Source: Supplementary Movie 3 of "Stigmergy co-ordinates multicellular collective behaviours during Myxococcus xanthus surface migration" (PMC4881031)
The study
The authors grow this soil bacterium between a glass coverslip and gellan-gum-solidified nutrient medium, where cells tend to spread as a monolayer, and examine how individual and group movements are organised. The species has two motility systems: gliding, and twitching powered by type IV pili.

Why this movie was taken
To follow cells closely at the leading edge, in fields where phase-dark trails were noticed, after 24 h at 30 °C. Three panels: left, wild-type (DK1622); middle, G+T- (ΔpilA, reported to glide only); right, G-T+ (ΔaglU, reported to twitch only). Imaging is phase contrast, in greyscale with no fluorescence shown; the medium contained the lipid dye FM1-43FX for separate fluorescence images. One frame every 10 s for 30 min (180 frames). The printed clock ends at 00:02:59, which disagrees with this and seems to advance 1 s per frame. Scale bar 20 µm.

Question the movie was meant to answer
How do cells of each strain move at the leading edge, and does their movement bear any relation to the phase-dark trails?

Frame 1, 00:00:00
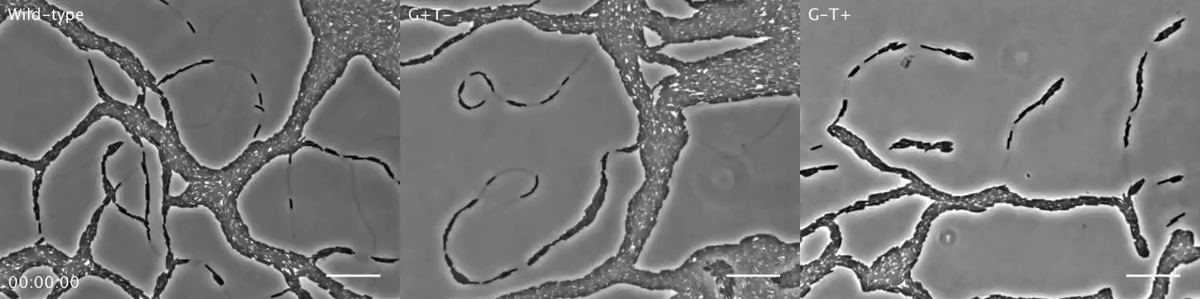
Myxococcus xanthus is a flexible, rod-shaped predator that moves along its long axis, here squeezed into a thin layer between glass and gellan gum. From other work, its gliding machinery assembles near the leading pole and pushes against the substrate through adhesion complexes, while type IV pili extend from that pole, attach and retract to pull the cell forward, often with neighbours. Cells also reverse by swapping their poles, and gliding cells deposit slime that others can follow. Removing pilA or aglU separates the two engines, so the movie can ask what each contributes at the edge and whether cells keep to the phase-dark trails.

All three strains have already built branching streams, flat rafts of aligned cells enclosing empty medium. Wild-type streams send out branches that thin to single-file chains, and in the close-up a faint dark trail continues beyond the end of one chain. Glide-only cells form long, curling end-to-end files, one nearly a closed loop, as if cells share a path. Twitch-only cells sit more in short, detached clusters beside narrow streams, probably reflecting pilus-dependent cohesion. A still cannot show whether the trail was left by departed cells or lies ahead as a route, perhaps slime or a furrow in the gel; the coming movement should help.

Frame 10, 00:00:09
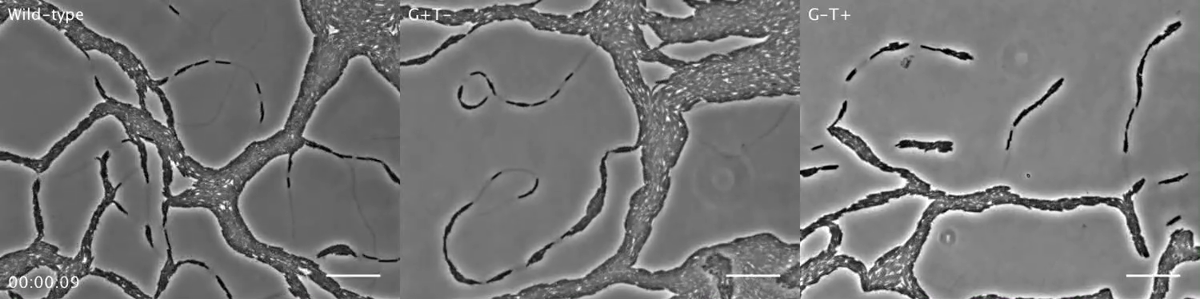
Wild-type cells are rebuilding their network within about 90 s (at the stated 10 s per frame), shuttling between streams and narrow files. Cells from the curved chain travel along its arc, and one reaches and merges with the thick stream. Beside the main stream, a long file splits: its upper part stays joined to the stream while cells below separate, and its side link to the neighbouring cluster breaks. At that cluster's curved tip, a cell bridges toward the stream as the tip detaches. A faint dark line seems to persist in the split file's gap, which suggests that used paths remain marked, though it cannot yet show that the mark guides cells.

Glide-only files shift only slightly and keep their curves, consistent with cells following one another along a shared path. Twitch-only cells stay grouped, and two clusters close their gap into a nearly continuous file, probably through pilus-mediated attraction. Both mutants rearrange less than wild type, perhaps because it combines the two engines, but one field each is weak evidence.

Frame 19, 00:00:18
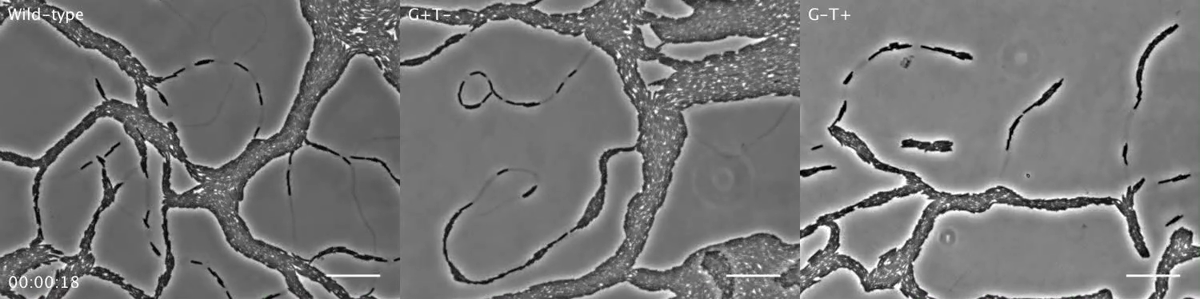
Wild-type cells now reuse the marked paths in both directions, the best evidence so far that trails bear on movement. The cluster's lower side branch withdraws into the cluster within about a minute, probably by reversal, and its former line stays faintly dark, so the trail outlasts the cells. At the cluster's tip, cells leave in opposite directions: one heads outward along a faint line already visible ahead of it, and a pair moves toward the main stream over the route another cell had crossed a minute or so earlier. The detached group elongates and splits; its upper cells splay where trails from the stream and the cluster appear to meet, as if aligning with different paths. Deposited slime or a groove in the gel could guide them equally well.

Glide-only cells close their loop, and a trail spans the gap in the lower spiral. The twitch-only file keeps the join it had just made but breaks lower down, where its lowest cells are left behind and a faint line spans the new gap. Pilus-mediated cohesion may thus hold in one part of a file while failing in another.

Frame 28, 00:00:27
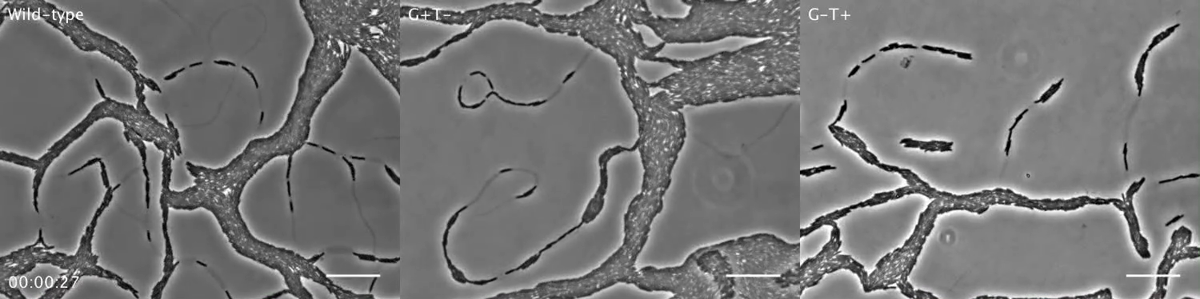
Wild-type cells recruit one another onto marked paths, so a lone scout's route becomes a file within about 90 s. The outbound cell creeps along its faint line while cells at the cluster tip swing round, extend after it and join up end to end. Across the main stream, cells in a side file bend onto a dark trail that has lain empty since the movie began, and a small group now points down it, the clearest turn onto an unoccupied mark so far. The pair that left the cluster's tip reaches the main stream and merges. Below, the file from that stream advances along the dark trail and takes in the first cell there; the previously splayed cells now line up with this trail, which weakens my idea that they were choosing different paths. The lowest cells leave it and join the neighbouring stream. The trail thus biases heading without confining cells; slime, a gel groove or contact with the cell ahead could each contribute.

Late in the interval the thick stream parts near its junction, so even wide streams are temporary. Glide-only files largely keep their curves. A twitch-only file separates into two groups, again showing that cohesion is reversible.

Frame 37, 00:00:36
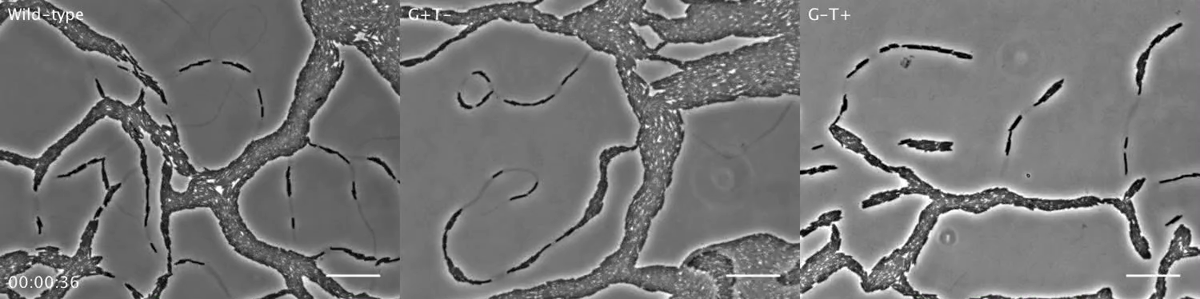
Wild-type cells remake connections as readily as they break them. Within about 90 s, raft cells advance to the junction and close the gap in the thick stream, while the raft behind them loosens and bright spaces open between its cells. The break was therefore transient, probably because cells moving along a flexible raft stretch its packing in one place as they fill another.

Across the main stream, the group that had turned onto the empty trail parts from its file and moves down the mark. Beside the stream, the outbound scout creeps on along its faint line and the file behind it lengthens the same way, supporting a shared route. A lone cell appears to leave the neighbouring branch tip and meet one from the lower cluster; they pair side by side, then stall. The cluster's column thins until its neck snaps into separate cells, probably because cells at its two ends pull apart. The faint lines near its tip remain, yet no cell follows them now, so a trail permits travel without compelling it.

The glide-only loop separates from its tail, and a twitch-only branch snaps midway, leaving a stub on each side, so both mutants also break contacts.

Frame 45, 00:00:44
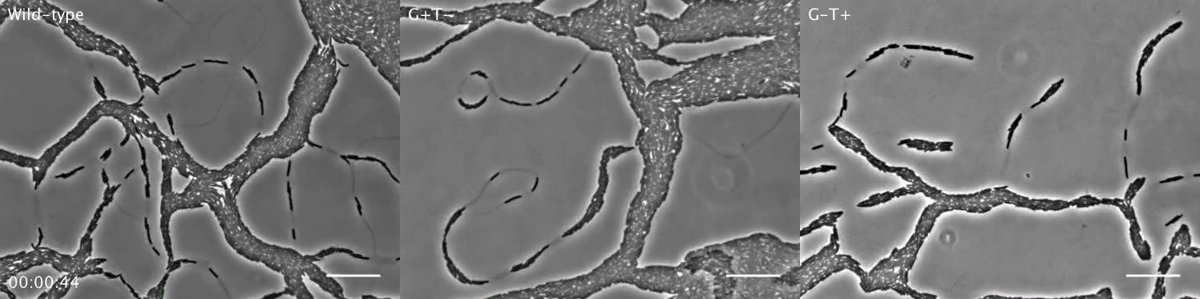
Wild-type cells at the stream edge form new links by splaying outward, much as scouts did earlier. The raft's pointed tip fans out, one cell swings toward the arc chain, and within about 30 s raft and chain join end to end. A spur from the main stream bends up and touches the same raft, but that contact thins almost at once. Nearby, a small group parts from the stream, keeping to the line of the raft's old side link, while the trail that branches off beside it stays empty, so a trail remains optional. Below, the stream's side stub seals against it, enclosing a pocket of medium.

The cluster's snapped neck closes within 10–20 s, so that break was transient, but its tip comes apart: the outbound group separates, a pair is left stranded, and one cell leaves the side spur along the faint line toward the file beside the main stream. Pili probably help cells reach neighbours, and bending and reversal probably separate them.

Glide-only cells keep to curved paths: the inner spiral's pair shifts along its faint arc, while the long file thins and opens gaps as cells gather in the thicker branch. Twitch-only groups barely rearrange, so pili alone do not guarantee rapid remodelling here.

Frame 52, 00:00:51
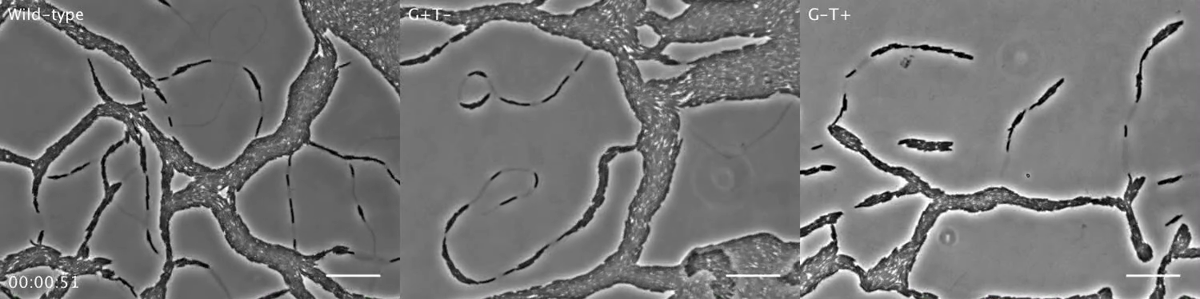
Wild-type cells now re-form the links they had broken, and they do so along the old routes. Within 20–30 s the stranded pair at the cluster's tip joins cells from the stream at one end and the cluster at the other, restoring a curved arch between them. The single cell that left the side spur reaches the neighbouring file along the faint line and merges with it by about 50 s, leaving the line visible behind it. That vacant trail was therefore still usable, which strengthens the case for guidance, though slime and a gel groove remain indistinguishable. Below, the lowest cell of the file joins the stream. Pili probably help close these last gaps.

Glide-only cells spread from the thick branch back along the long file, closing gaps without abandoning its curve, as expected if cells reverse on a shared path. In the twitch-only field, one split file rejoins, while the lower cell of another slides along a faint line until its front enters the raft. This is a first sign that pilus-only cells also travel on marks, although pili could simply have pulled it toward the raft.

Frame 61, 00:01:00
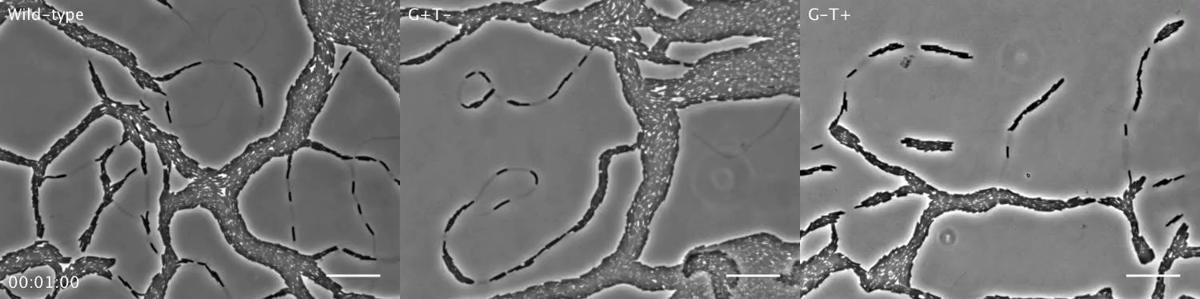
Wild-type cells keep breaking and rejoining their files while the routes persist. The file beside the main stream draws apart within about a minute: its upper cells gather toward the stream, while its lower cells bunch together and one heads off below. A dark line remains exactly where the file had been. The mark therefore lies on a path cells had just used, as deposited slime or a pressed furrow would, though they may have inherited it from earlier traffic.

In the neighbouring cluster, the arch's link to the stream opens again and then nearly closes, while the cluster's foot pulls free of the lower raft, as expected if opposing movements repeatedly stretch loose contacts. Outside its elbow, the outbound file splits within about 40 s: the leading cells reach the next stream, while the last cell goes back along the same line and joins the elbow. Neighbours on one trail can therefore head opposite ways. At the cluster's other spur, cells extend toward the split file along another faint line.

Glide-only files largely retain their curves despite small shifts. Twitch-only cells barely advance, but one upper file separates and a diagonal group sheds a trailing cell.

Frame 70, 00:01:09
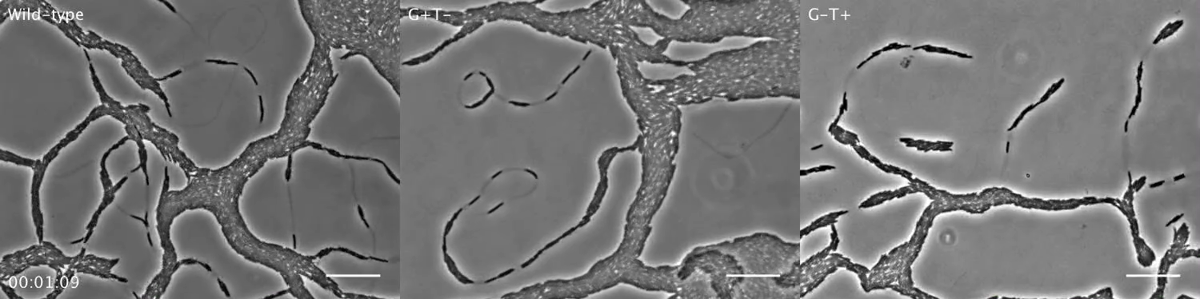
Wild-type cells now split among marked routes where trails meet. Below the file beside the main stream, the lone cell heads down its line and merges with the stream, while the bunched group loosens over the last minute into a Y: one cell swings onto the diagonal line toward the cluster, another points up the vacated vertical trail and a third trails below. This revives my earlier idea that cells choose between paths at a junction, although slime and a furrow would look the same.

The arch's link to the stream closes early and stays closed through the interval. The cell that had come back to the elbow falls into line, while the outbound group beyond it slips fully into the next stream within about a minute, completing that crossing and leaving the elbow line empty but visible. The side spur reaches the file, then a cell crosses and the gap reopens; the foot similarly touches the lower raft, passes a cell across and parts. Brief contacts thus exchange cells, probably aided by pili.

Glide-only files keep their curves; twitch-only cells mostly stay put, though the upper groups nearly rejoin.

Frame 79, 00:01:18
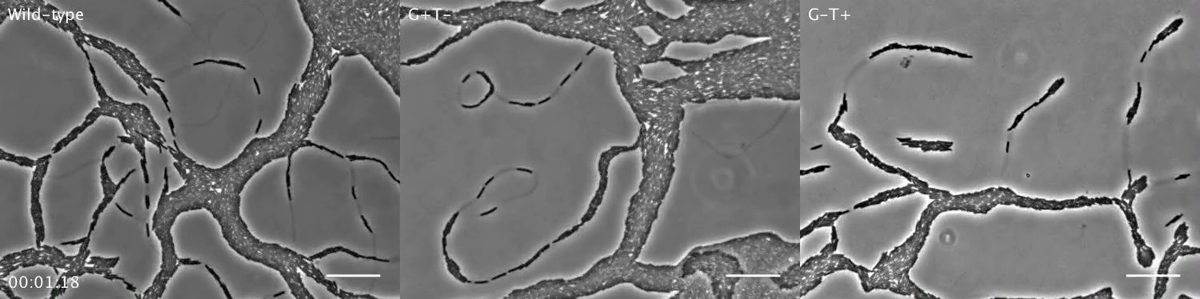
Wild-type cells resolve last note's Y by committing to separate marked lines. Cells from the stream move down the vacated vertical trail and refill it within about a minute as a gapped file, while the diagonal pair detaches from the junction and follows its faint line almost to the cluster. This strengthens the case that trails steer cells at crossings, whether through slime or a furrow.

The cluster's foot reaches the lower raft and thickens into a firm join, but the arch's link to the stream opens, reseals and opens again, so its hold was brief. Opposing movements at the two ends probably keep stretching it. Above, the raft loses its link to the arc chain and, late in the interval, sends a file down to the main stream.

Glide-only cells keep their curves. Twitch-only cells close a gap in the upper file, and near the raft two cells part along one line: within about a minute one slides into the raft while the other moves slowly away, the line staying faintly dark between them. Trails, and travel along them, may therefore not require the gliding engine.

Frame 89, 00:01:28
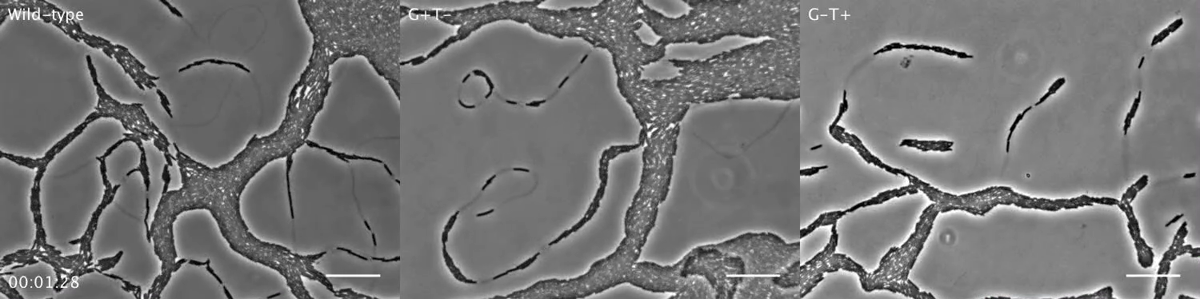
Wild-type cells reverse on marked lines rather than committing to them, which corrects my last note. The diagonal pair stops short of the cluster, backs along the same faint line over about a minute and rejoins the vertical file's foot, leaving the line visible behind it. Retracing a path so closely fits a pole swap on a guiding trail, whether slime or furrow.

Meanwhile the cluster's tip and the stream's hook meet early and hold as an arch. Its side spur touches the vertical file, then parts as cells shift onto the file, leaving another faint trace. The neck snaps and reseals within about 40 s, again suggesting opposing pulls.

Above, the raft loses its new file to the main stream and its older side branch, while the arc chain's trailing cells appear to close up along the curve.

Glide-only cells keep their curves. Twitch-only groups barely advance, though one straggler closes up with its file, perhaps by pilus retraction.

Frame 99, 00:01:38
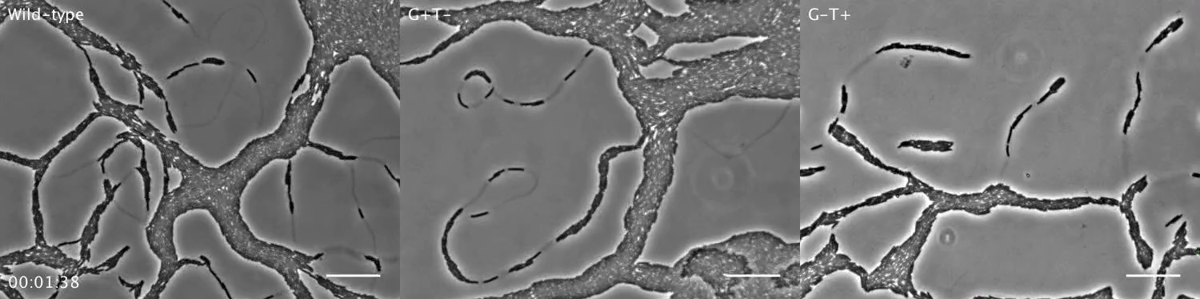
Wild-type cells on one path now part in opposite directions, which shows how files break without losing the route. The vertical file splits early in the interval: within about 40 s its lowest cells slip into the main stream, while the upper cells bunch into a shorter, thicker spur. The diagonal line to the cluster stays dark and unused. The arc chain also stretches along its own curve, with one cell leading on and others trailing toward the raft, as expected if neighbours reverse independently.

The arch's upper join holds, but its cluster-side limb thins steadily and snaps only near the end, again suggesting opposing pulls. Elbow cells briefly point along a vacant line without following it. Near the cluster's foot, a side cell extends to the lower raft, enclosing medium. Above, the raft regains a file to the main stream.

Glide-only cells keep their curves. Twitch-only cells close one file and detach another from its stream, so pili alone permit modest rearrangement.

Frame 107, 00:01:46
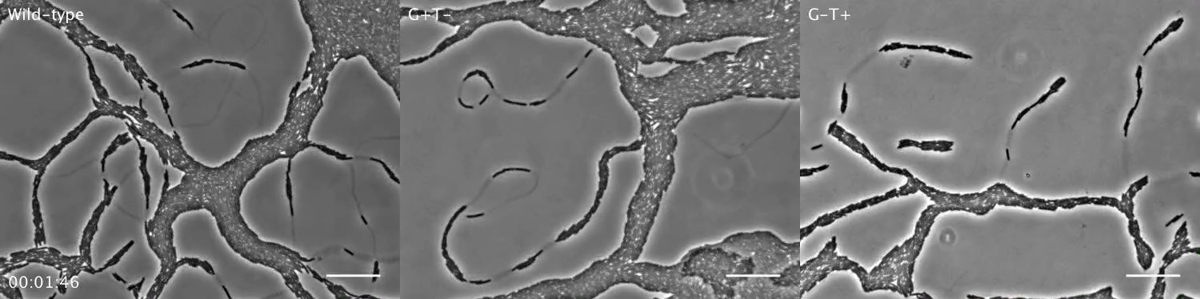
Wild-type cells again make and undo contacts by moving back and forth, probably through reversals. The side cell that bridged the cluster's foot to the lower raft slides back into the cluster within about 40 s, reopening the enclosed medium. Over much the same period the arch's snapped limb closes up, only to part again at the end. The lowest cell of the vertical file peels off and joins the stream, and the remaining file then lengthens downward after it, as if reusing its route. In the last 20–30 s, the arch's upper join breaks, so its long hold was also temporary, while the file stays linked to the main stream. The diagonal lines and the elbow line remain visible but unused.

Above, the arc chain compacts along its curve: rear cells catch up with the leader, leaving a free group with trail ahead. Neighbours that part can thus regroup on a shared path.

Glide-only cells keep their curves. Twitch-only cells close a gap in one file and narrow another, while one trailing cell separates, perhaps reflecting uneven pilus pulling.

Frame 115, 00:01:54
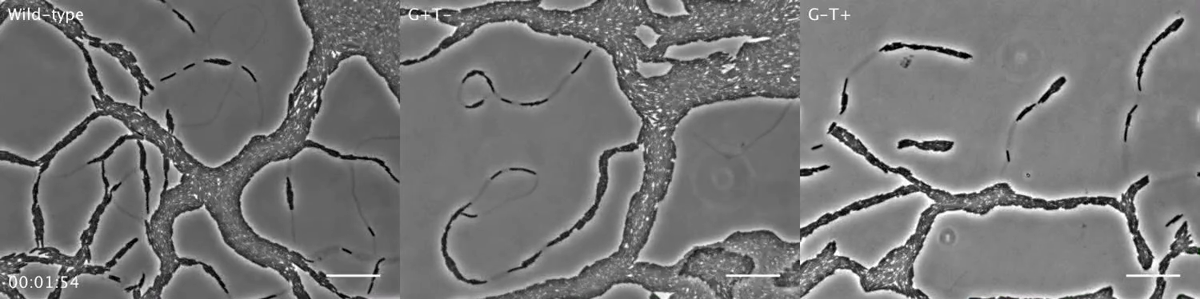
Wild-type cells switch paths at the elbow and reconnect by a different route. Over the first 30–40 s, the lower end of the arch swings away from the cluster until its tip lies along the long-vacant elbow line, while the arch's top regains the link to the stream it had just lost. A cell at the cluster's tip meanwhile extends up the old limb's route and by about 70 s meets the arch's side, turning the broken limb into a three-way junction. The elbow line therefore stayed usable without traffic, favouring lasting guidance by slime or a furrow. Tip bending probably starts the turn and pili may help close the gap, but neither is resolved here.

The arc chain's compact group spreads in both directions along its curve, so that regrouping was brief, probably because neighbours reverse independently. The raft again loses its file to the main stream.

Glide-only cells keep their curves. Twitch-only cells open gaps in two files but barely advance.

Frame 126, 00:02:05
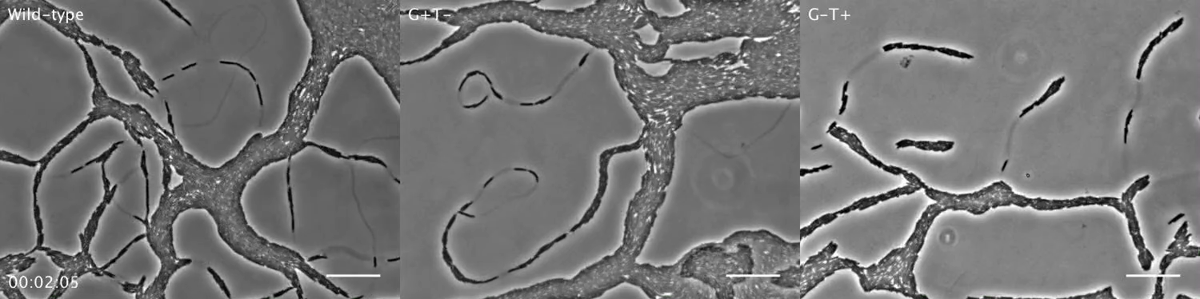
Wild-type cells now reuse two long-vacant lines, strengthening the case that trails keep steering after traffic stops. The arch's upper end loses its regained link to the stream within 40–50 s, leaving that link brief, while its lower tip stays on the elbow line and, in the last 20–30 s, sends a cell ahead along it. The limb to the cluster holds throughout. Beside the main stream, a cell gradually points out along the diagonal line toward the cluster. The nearby vertical file reaches the stream below but parts from its hook above, probably as its cells move down the path. Slime or a furrow still fits equally well; front-pole bending and pili could aid entry.

Across the stream, a detached file rejoins its parent branch, and some arc-chain cells advance around their curve away from the raft.

Glide-only cells nearly close their loop again along the same curve. Twitch-only cells close a small gap, while a straggler stays apart on a faint line.

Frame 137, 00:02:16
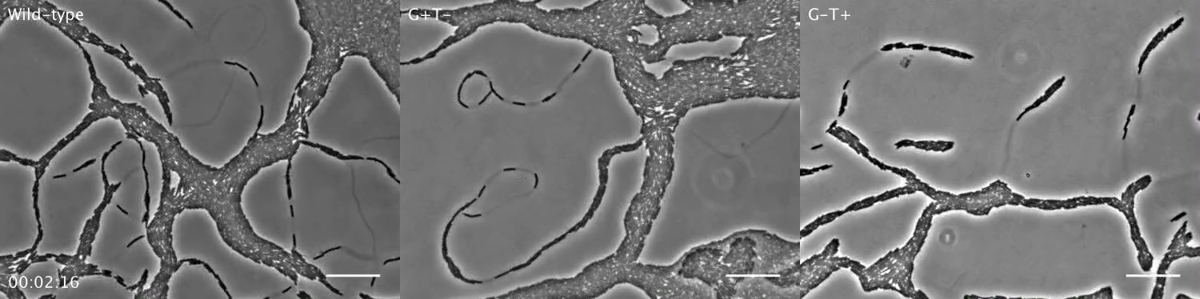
Wild-type cells shift the arc chain from one anchor to another along its own curve. Over about 70 s its raft-side limb empties as the raft's tip thickens and loses its touch with the main stream, probably because cells slid back into the raft. At the far end, the leading cell moves down its faint line; a stream-edge cell swings out along the same line, and they join within 20–30 s, probably helped by pili. Across the stream, a vertical file stretches downward behind a slow lead cell.

On the elbow line, two cells part from the arch and head toward the next stream while the limb to the cluster holds. A lone cell now travels on the diagonal, so that line is in use again.

In the twitch-only field, the straggler leaves its group behind, moves along its faint line and enters the stream. This strengthens my hint that pilus-driven movement can also follow trails, though one cell cannot separate slime or a furrow from pilus pulling toward neighbours. Glide-only cells fill gaps in the long file without leaving its curve.

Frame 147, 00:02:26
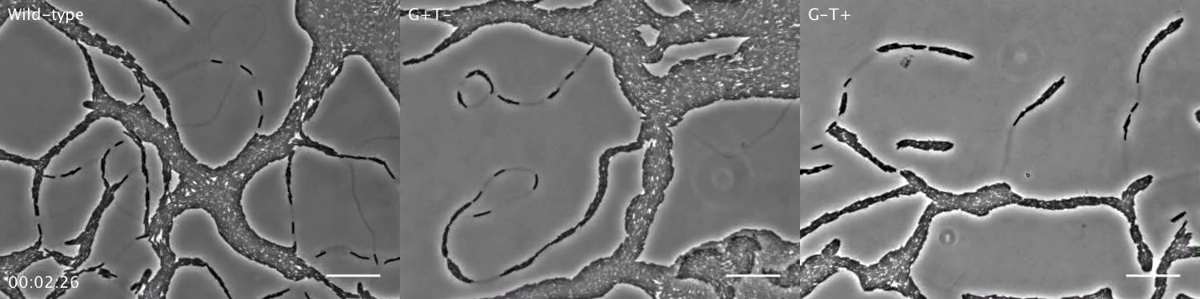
Wild-type cells now complete two crossings on faint lines. The lone cell on the diagonal reaches the cluster within about 20 s and merges by about 70 s, leaving the line visible behind it; earlier, a pair had turned back short of this goal. Meanwhile the elbow-line group advances end to end until its leader touches the next stream. An arch cell briefly swings out after them, then falls back into line, so a marked entrance still does not compel pursuit. Lasting slime or a furrow remains an equal explanation.

That neighbouring stream snaps below the contact, then a cell from its lower end stretches into the gap, narrowing it. The arc chain loosens along its curve as a rear cell slides back toward the raft, probably by independent reversal, while the raft's tip regains the main stream.

The glide-only loop reopens without leaving its curve. Twitch-only groups barely advance, although the upper-left branch nearly parts from its stream.

